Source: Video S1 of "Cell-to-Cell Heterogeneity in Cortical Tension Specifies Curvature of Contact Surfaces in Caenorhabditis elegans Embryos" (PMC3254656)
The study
The authors ask what sets the shape of the contact surface between the two cells of the two-cell embryo, the larger anterior cell AB and the smaller posterior cell P1. Earlier work showed that this surface is flat early in the two-cell stage and curved later. They use laser cell fusion, drugs, mutants, fluorescence imaging and simulation.

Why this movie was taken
It is an example of laser-induced cell fusion done before the contact surface curves. A wild-type embryo on an agar pad is filmed at its center plane with DIC optics; there is no fluorescent marker. A UV laser (337 nm) hits a peripheral site of the contact surface several times; for the early time point, this was about 4 min after the first division was complete. Single panel, AB (larger cell) on the left, P1 on the right. Images are 100 ms apart; the printed clock runs from 0 to 30 sec. No scale bar is visible in the frames provided. The exact moments of the laser pulses are not stated.

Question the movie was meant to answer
When the boundary between the two cells is opened by the laser, do the cytoplasmic granules move, and if so where, in which direction and how fast?

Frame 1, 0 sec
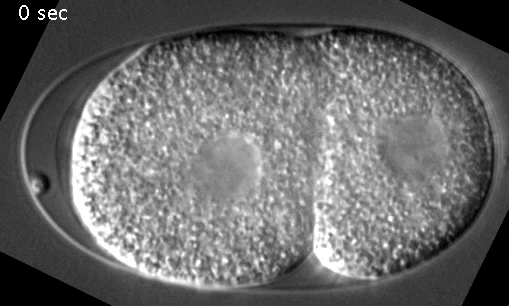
The two cells of this embryo, AB and P1, share one eggshell and press against each other across a double membrane, each backed by an actomyosin cortex. The cortex is under tension, so it pressurises the cytoplasm it encloses. If one cell had the higher pressure, it should tend to bulge into its neighbour, though the stiffness of the contact and of the cell surfaces could also set the shape. Opening the contact with the laser turns the embryo into a pressure gauge: yolk and other granules, which give the cytoplasm its DIC texture, should be carried through the hole toward the lower-pressure cell. Little flow would suggest nearly equal pressures, provided the hole is really open.

Both cells now appear to be in interphase or early prophase, each with a granule-free nucleus and no visible spindle. The visible stretch of the contact is nearly straight, as expected at this early stage, and ends in a deep notch between the cells on one side. Toward the opposite side the boundary fades and granules look continuous between AB and P1. The laser may already have opened the membranes there, or they may simply be tilted or poorly contrasted; a still frame cannot distinguish these, or show flow.

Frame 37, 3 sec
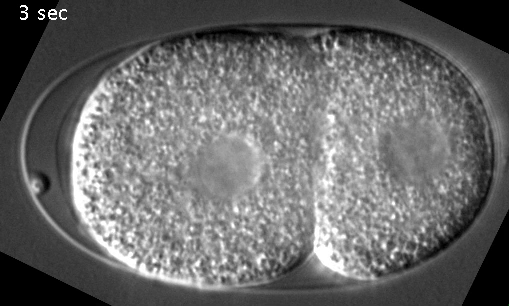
AB begins to push cytoplasm toward P1 about two seconds into the record, at the faded end of the contact. Before that, granules on both sides only jitter. Then those in AB's corner beside the contact start moving together toward P1, at roughly 0.15 to 0.2 µm/s (taking the eggshell as 50 µm long). P1 granules just beyond give way more slowly in the same direction. The rest of the contact carries no such movement, and the visible stretch stays nearly straight.

At this scale viscosity dominates and inertia is negligible, so a pressure difference should push granules as soon as a hole forms. A sudden, one-directional start confined to within about 3 µm of one end is what a laser hole at the edge would give. It suggests that AB's pressure is already above P1's although the contact is flat. No pulse or hole is visible, so AB's corner could instead be bulging against an intact membrane; a bulge should stop or visibly move the boundary, whereas flow through a hole can go on.

A thin curved bright thread in AB beside this corner, present from the start, breaks up as the movement begins. It may be a membrane fold or a row of granules pulled apart.

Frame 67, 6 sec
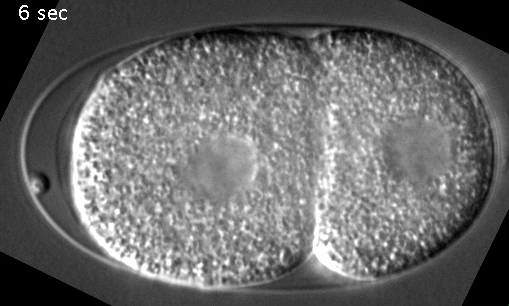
AB keeps feeding cytoplasm toward P1 next to the notch, and the movement is now at its fastest, about 0.2 µm/s. Granules converge on the corner from AB's side, and P1 granules just past the boundary shift away from the notch at roughly half that speed. At the opposite notch and along the rest of the contact nothing moves faster than about 0.05 µm/s, so this is local and not whole-embryo drift.

A dark AB margin now runs inward from a clearer notch, with granules passing close beneath it. Part of the motion may still be AB's own edge swinging toward P1, but granules in both cells go the same way, as flow through a small opening beyond the end of this margin would require. The short bright streak that appears in AB here lies in the path of the moving granules, and is probably a row of granules drawn out along it.

The P1 nucleus creeps away from the contact together with the granules around it, as if incoming cytoplasm were pushing them. The AB nucleus and its neighbours drift a few tenths of a micrometre away from the contact, against the stream, so microtubule forces or an internal counterflow are likelier than suction from the hole.

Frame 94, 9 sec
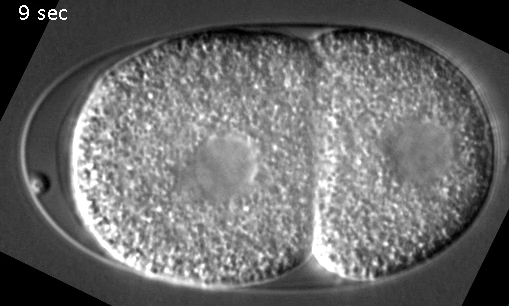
AB cytoplasm continues to pass toward P1 near the notch, at about 0.15 to 0.18 µm/s. On P1's side the stream turns inward, and granules there move away from the notch at roughly 0.1 µm/s. Along most of the contact, which is easier to follow and remains nearly straight, no granules cross. The path lies within about 3 µm of the notch, so any hole is small and has not spread along the contact.

The motion has now lasted several seconds without the boundary shifting bodily into P1. That favours granules passing through an opening over AB merely bulging against a closed membrane. AB's pressure would then exceed P1's, though the speed also depends on how wide the hole is and on the viscosity of the cytoplasm.

The short streak in AB is gone, so it left no lasting visible lesion. Beside the AB nucleus, on the side away from the contact, a smooth granule-poor zone stands out from the rounder nuclear outline. It is probably a centrosome region whose microtubules exclude yolk.

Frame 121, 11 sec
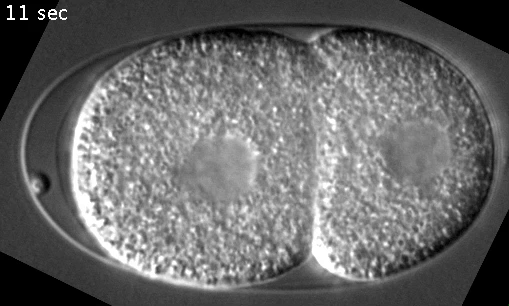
AB goes on losing cytoplasm to P1 beside the notch, at up to about 0.18 µm/s, and its surface there now visibly responds. The notch widens into a shallow V, mainly because AB's shoulder draws away from the eggshell. A cell that drains through a hole at its edge should slacken and retreat just there, so this probably reflects outflow, helped by recoil or contraction of a damaged cortex; the movie does not separate these.

The boundary just inside the notch becomes harder to follow, and obliquely aligned granules replace a dark line. Their slant matches the direction of travel, from AB's shoulder into P1, so they probably are the stream itself passing where the membranes are open or out of focus.

The rest of the contact remains nearly straight with no crossing granules, and granules deeper in AB barely shift. The flow therefore draws mainly on the corner of AB next to the opening and does not empty the cell as a whole.

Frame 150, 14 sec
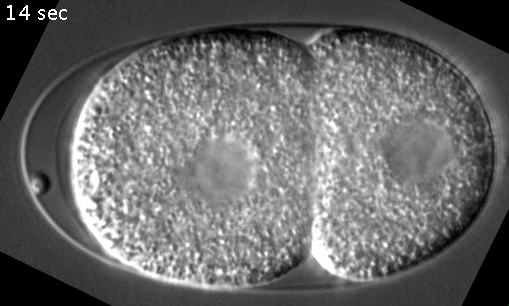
AB rounds up beside the notch while its cytoplasm keeps crossing into P1 just inside, now at about 0.14 µm/s. AB's shoulder curves more steeply down to the contact, and the notch is close to 1 µm deeper than at the start. A dark AB margin becomes distinct and persists. The granules pass inward of the end of that margin, so a clear margin does not mean a closed contact: it marks the edge of AB above the opening.

P1 granules near the notch lose their oblique alignment and become a finer, more jumbled texture, as cytoplasm arriving from AB mixes in and pushes older granules inward. The bright cluster beside the contact deeper in P1 is not quite still. It creeps about 0.2 µm away from the notch in this interval, as expected of material downstream of the inflow.

The P1 nucleus grows slightly more angular while the AB nucleus looks smaller; a small focus change or pulling by microtubules could do this without any pressure.

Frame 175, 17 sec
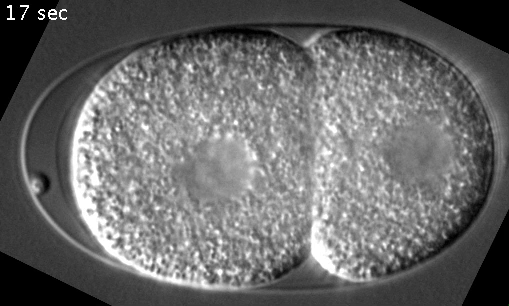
AB still sends cytoplasm into P1 through the region beside the notch, at a steady 0.13 µm/s or so, and P1 carries it onward: granules just past the boundary move inward and away from the contact at about 0.15 µm/s. The bright cluster inside P1 is a useful landmark because it lies beside this path; it creeps about 0.3 µm farther from the notch. Along the rest of the contact nothing crosses, and that stretch stays nearly straight.

The notch deepens by roughly another 0.4 µm, and AB's dark margin reaches farther inward while its shoulder stays rounded. The surface change is therefore continuing alongside the flow. A steady stream with a slowly retreating AB shoulder fits a small, stable opening between a cell at slightly higher pressure and one at lower pressure. Contraction of AB's cortex around a wound could add to the push.

The P1 nuclear edge softens and AB's granule-poor zone beside its nucleus becomes clearer; a slight focus change or nuclear rotation is likelier than transport.

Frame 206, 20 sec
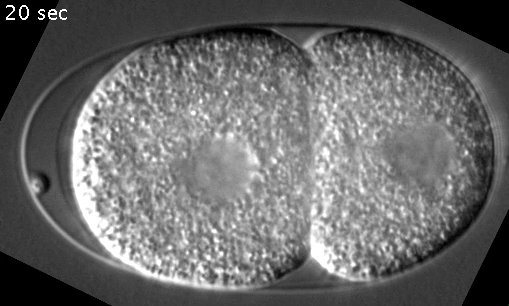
AB and P1 remain joined by the slow stream beside the notch, about 0.14 µm/s from AB into P1. Granules in AB's shoulder move toward the boundary at a similar speed and those beyond it spread inward through P1, so supply and outflow roughly match. The contact farther from the notch stays nearly straight and carries no such flow.

Granules between the AB nucleus and the contact shift by about half a micrometre, but along the contact, away from the notch, and not toward P1. AB's interior is therefore rearranging slowly while only its corner feeds the opening. Granules toward AB's anterior cortex hardly move, as expected if viscous resistance confines the strong flow to the neighbourhood of a small hole.

A short oblique bright streak appears in P1 beside the contact, in the path of the incoming granules. It is probably a row of them drawn out by the flow. The granule texture also changes abruptly late in the interval in both cells at once, but this falls on a regular refresh of the compressed video and says nothing about centrosomes or focus.

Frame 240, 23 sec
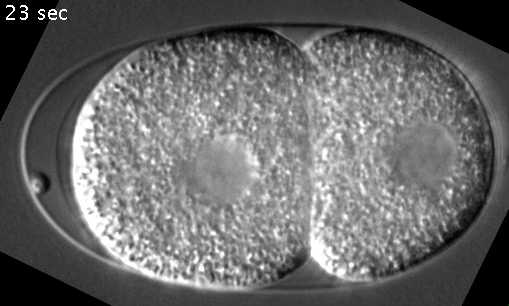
AB cytoplasm is still entering P1, and the stream is easiest to see now. Just inside the notch, granules are drawn out into thin slanting threads where AB's dark margin ends, and they pass into P1 at about 0.18 µm/s. Stretching is what a viscous fluid should show where it speeds up through a narrow gap, so these threads probably mark the opening, perhaps 2 to 3 µm across in this plane.

The contact farther in remains nearly straight, and a pale band makes it easier to follow. Granules beside its middle third creep only about 0.2 µm. This stillness does not argue against fusion, because a small hole at the edge moves mainly the cytoplasm close to it. It does show that the membranes here are still in place.

The oblique streak in P1 persists, tilting slightly, and lies along the inflow, so a row of granules carried in from the opening remains the likeliest reading. The P1 nucleus looks rounder as the smooth zone on its contact-facing side fades, perhaps because that zone has left focus.

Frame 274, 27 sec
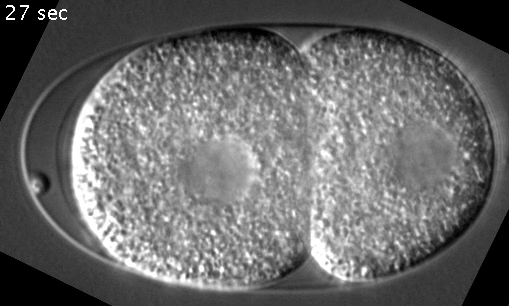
AB continues to discharge into P1 beside the notch at about 0.16 µm/s, and here the contact is hard to trace by the end of the interval because granules run across it. Bright granules on the P1 side of the gap line up obliquely from the notch inward, along the direction of travel. The boundary farther from the notch stays nearly straight, with nothing crossing it.

AB's shoulder keeps retreating and the notch is now well over 1.5 µm deeper than at the start, while P1's shoulder is little changed. That asymmetry fits AB giving up volume near the opening and P1 taking it in, although the amount is too small to see as swelling of P1, whose outer side is held by the eggshell. A local contraction of AB's cortex could deepen the notch as well, and might itself help to drive the flow.

The abrupt change of granule texture late in the interval is a refresh of the compressed video, so it is no sign of centrosome movement. P1's oblique streak disappears, as a passing row of granules should and a laser lesion should not.

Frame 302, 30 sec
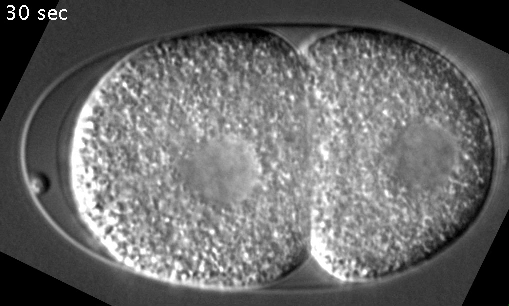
AB is still pushing cytoplasm into P1 when the record ends, at about 0.13 µm/s beside the notch, with no sign of the flow stopping. Since it began, it could have carried granules in the core of the stream about 4 µm in all, from AB's shoulder into P1. The boundary has not moved into P1 over that time; if anything it sits slightly closer to AB. A bulging but closed membrane cannot explain that, so AB and P1 have most probably been joined by a small opening at this edge.

AB's margin is easier to trace inward from the notch again, and granules stream past its inner end. The contact elsewhere stays nearly straight, and neither cell swells visibly, because the volume moved is small.

The AB nucleus edges toward the contact by a few tenths of a micrometre, more than most granules around it, so microtubule forces or a focus change explain this better than bulk flow.

The direction means that AB's pressure is higher than P1's even while their contact is flat. The slow speed suggests that the difference is small, or the hole narrow; the same operation at the curved stage would be the telling comparison.

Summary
AB and P1 share an eggshell, and tension in each actomyosin cortex pressurises the cytoplasm inside. For the first two seconds granules only jitter. Then AB cytoplasm starts to move toward P1 at one end of the contact, and it keeps doing so until the record ends at 30 sec. The stream is narrow: it crosses within a few micrometres of the notch, turns inward in P1 and fades with distance. The rest of the contact stays nearly straight and nothing crosses it. Such a sudden, local, one-way start is best explained by a small laser opening at the edge, although neither the pulse nor the hole is visible.

AB's surface changes with the flow. The shallow dip at that end deepens steadily into a V as AB's shoulder retreats, while the opposite notch barely changes. P1's nucleus drifts away from the contact together with the granules around it. Abrupt changes of texture recur at the video's regular refresh and are not biological.

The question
Yes, granules move, from AB into P1 beside the notch. The fastest reach about 0.2 µm/s between 3 and 6 sec, and later about 0.13 to 0.18 µm/s (taking the eggshell as 50 µm long), or roughly 4 µm in all. AB's pressure is therefore probably already higher than P1's at the flat stage. In the companion movie, made after the contact has curved, granules go the same way at about 0.5 to 0.9 µm/s, and the whole contact recoils toward AB. The early flow is some four times slower, which suggests a smaller pressure difference, but hole size and cytoplasmic viscosity were not matched, and each stage is one embryo here.

Other work on embryos freed from the eggshell found higher cortical tension and about twofold more cortical myosin in AB than in P1, with both tensions rising about twofold through interphase [PMC12236823]. That fits a pressure difference that is small early and grows.

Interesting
1. A flat contact coexists with flow from AB to P1. I am confident of the direction, less of the cause: a small pressure difference may be too weak to bend the contact visibly, or contraction of AB's cortex around the wound may drive the flow. Test: repeat with myosin inhibited and with a laser wound to AB away from the contact, and confirm the opening by dye transfer.

2. The notch at the flowing end deepens by nearly 2 µm. AB draining through the hole, contraction of its cortex or lost adhesion could each do this. Test: image labelled myosin and membrane, with unirradiated controls, and ask whether notch depth follows the volume transferred.

3. P1's nucleus and the granules around it drift about 1 µm away from the contact, while granules around AB's nucleus drift about 0.5 µm the other way, mostly by 11 sec. Inflow could push P1's nucleus, but it cannot explain AB's. Circulation inside each cell or microtubule pulling may contribute. The contact also shifts 0.2 to 0.4 µm toward AB, with low confidence. Test: track nuclei, centrosomes and granules in three dimensions, with and without partial dynein depletion.

